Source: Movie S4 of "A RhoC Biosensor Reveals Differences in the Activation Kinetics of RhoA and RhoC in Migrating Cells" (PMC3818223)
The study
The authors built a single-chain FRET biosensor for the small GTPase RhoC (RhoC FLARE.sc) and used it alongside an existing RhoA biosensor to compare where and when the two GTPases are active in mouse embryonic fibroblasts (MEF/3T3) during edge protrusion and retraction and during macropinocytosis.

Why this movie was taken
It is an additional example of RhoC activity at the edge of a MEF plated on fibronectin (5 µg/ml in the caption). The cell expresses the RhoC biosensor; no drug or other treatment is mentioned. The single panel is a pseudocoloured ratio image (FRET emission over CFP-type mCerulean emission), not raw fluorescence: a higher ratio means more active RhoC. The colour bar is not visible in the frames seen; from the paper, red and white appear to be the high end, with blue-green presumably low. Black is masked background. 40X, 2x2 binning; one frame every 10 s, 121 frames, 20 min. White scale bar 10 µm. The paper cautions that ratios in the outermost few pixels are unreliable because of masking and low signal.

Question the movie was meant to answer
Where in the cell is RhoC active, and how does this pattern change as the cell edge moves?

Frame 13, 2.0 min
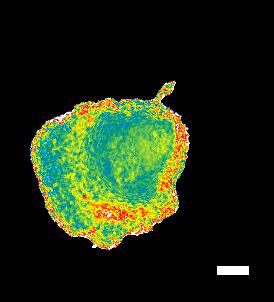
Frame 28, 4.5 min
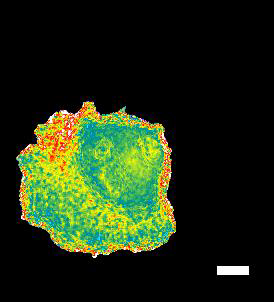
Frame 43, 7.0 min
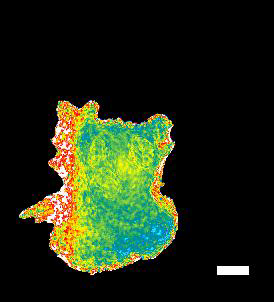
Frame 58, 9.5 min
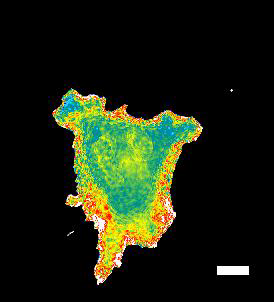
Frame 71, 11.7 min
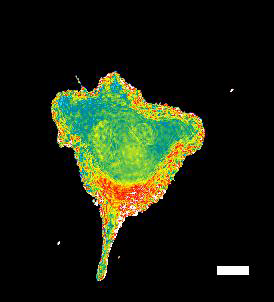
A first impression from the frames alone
The same edge region flips from the highest to among the lowest RhoC ratios, then protrudes. Seen: the shoulder is one of the most active regions at 4.0-6.2 min, is fading by 7.3-8.0 min, and by 8.5-9.7 min reads lower than the cell centre while it spreads as a lobe. It then stays mostly low for several minutes. A drop below the interior level, rather than a return to it, suggests active suppression or a refractory phase. Inference: the retraction episode may recruit a GAP or release Rac, so that a spent contractile zone becomes the next protrusion site. From other work, Rac-Rho antagonism through RhoGAPs is known, but a RhoC undershoot at a formerly active edge is not covered by the background.

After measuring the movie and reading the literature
RhoC signal falls where a cell edge re-extends
In one fibroblast, the tip of an edge zone with high RhoC signal dropped slightly below the cell interior over about two minutes as it pushed out again, but most other low spots that formed in advancing edge of the same cell had no strong high phase before them.

What cannot be settled comes first. There is no raw channel, edge dead-sensor control, Rac or GAP readout or second stimulus, so the cause of the event is untested, and the pattern below does not hold in all of the paper's cells.

The event is real, once in one cell. The small GTPase RhoC reads high along the upper-left shoulder of this fibroblast while that edge pulls back. A spot fixed to the substrate at its upper tip falls from 0.38 above the interior at frame 25 to level with it at frame 53 and 0.11-0.16 below it at frames 61-69, and stays low for minutes. The tip advances as the ratio falls. The interior is steady, so bleaching does not explain it.

"Same edge region" is too broad. Most of the hot band lay on ground that the cell abandoned, the flank retreating about 15 um. The lobe grew from the upper tip beside a cooler small protrusion, and the flank itself never fell below the interior.

The proposed refractory phase is not supported. A search that does find the lobe finds seven low cores in advancing edge; five had no strong hot phase in the five minutes before. The left front was low before it first heated on film. Some results go the other way. The lobe is the longest-lived of these cores and had the highest earlier signal, a stricter cut-off gives four of eight cores with earlier heat (two from this lobe), and deepening hot pixels show a small excess at 4-6 minutes but not at 2-3. These leave a small probability for history dependence.

In this cell, edge being gained reads lower than edge being lost (27 and 24 patches), so I read the flip as part of ordinary alternation. But only 2 of 27 gained patches average below the interior, so a sub-interior core is less common than a plain fall. In the other RhoC cell and one of two RhoA cells, gained edge reads higher than lost edge, and the paper's pooled RhoC-velocity correlation is weakly positive. A thin-lobe effect remains possible, although similar speckle noise in band and lobe argues against it.

The paper does not describe the event. Nearest is PMC10724141: Rho enriched in retraction and depleted in protrusion; self-limiting Rho is also in print. What is left is one RhoC example.

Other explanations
1. Suppression or refractory phase set off by the preceding high phase. For: the lobe is both previously hottest and longest low; 4 of 8 at the strict cut-off; 6 min excess. Against: 5 of 7 cores without a strong hot phase; no relation of prior peak to later level over newly gained patches (Spearman -0.17, p=0.42, n=25; 0.15, p=0.29, n=54), though that test scored the lobe itself +0.12 at f61 and so is insensitive to cores. About 0.1.
2. Thickness, background or sensor distribution in a thin lobe. For: no donor image or edge control. Against: speckle noise, a crude signal proxy, is similar in hot band (0.077-0.093) and lobe (0.079-0.110) with opposite ratios; outer 3-4 px excluded. About 0.2 as main cause of the sub-interior level.
3. Material replacement: hot cortex is pulled away and fresh lamella grows in. For: hot band mostly vacated, cooler tip beside it. Compatible with the best explanation; about 0.4 as a contributor.
4. Bleaching or display drift. Against: interior 0.49-0.52 over f1-97. Under 0.02.

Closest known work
Nearest: PMC10724141 (opened, passages): in A431 cells Rho is highly enriched in retraction and depleted in protrusion. Same phase relation; its sensor detects RhoA, B and C together. Left as new here: one RhoC-sensor example in one fibroblast, with a core slightly below interior.
PMC11378911 (opened, passages): Rho absent in protrusions, active in retractions, excitable, myosin 2 as slow negative feedback; endothelial, RhoB sensor named in the passages read. The self-limiting idea is thus in print.
PMC4857094 (opened, passages): RhoA/B/C FRET sensors in endothelial cells; RhoB zones precede contraction, protrusions lack them; RhoA/C activation starts at the periphery. No undershoot found.
PMC4766498 (opened, passages): RhoA inhibited in PDGF-induced protrusion, returns in stalling, stays on in retraction.
PMC7949024 (opened, passages): Rac-driven actin recruits the RhoGAP Myo9b, locally inhibiting Rho; mechanism not tested here.
PMC8942371 (opened, passages): high RhoA-GTP precedes retractions; Rac1 nadirs and peaks limit cycles.
PMC7380942, PMC12113259: abstracts only.

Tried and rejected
My first draft called sub-interior the usual level of this cell's protrusions; the event count (2 of 27 gained patches) rejected that. Hue-only calibration merges cyan and teal and was replaced. The colour path fits S1 and S2 well (6.6, 3.7) but S4 and S3 poorly (29.6, 35.3), so fine magnitudes are not trusted. Substrate pixels, hot v neutral, falling below interior: 0.10 v 0.18 (2 min), 0.16 v 0.18 (3), 0.20 v 0.18 (4), 0.21 v 0.17 (6); deepening pixels only: 0.21 v 0.30, 0.26 v 0.28, 0.29 v 0.24, 0.32 v 0.21. Top-15% pixels falling to the bottom 30% in 4 min: 0.47 in S4, 0.007 S3, 0.02 S1, 0.09 S2; largest S4 patches are lower-right, not the shoulder, and S4 is far more motile (vacated 0.66 v 0.02-0.20). Gained v lost edge, median above interior: S3 +0.42 v +0.24, S1 +0.40 v +0.18 (opposite to S4); S2 +0.10 v +0.18 (same direction). Frame differences are smooth, no repeats.

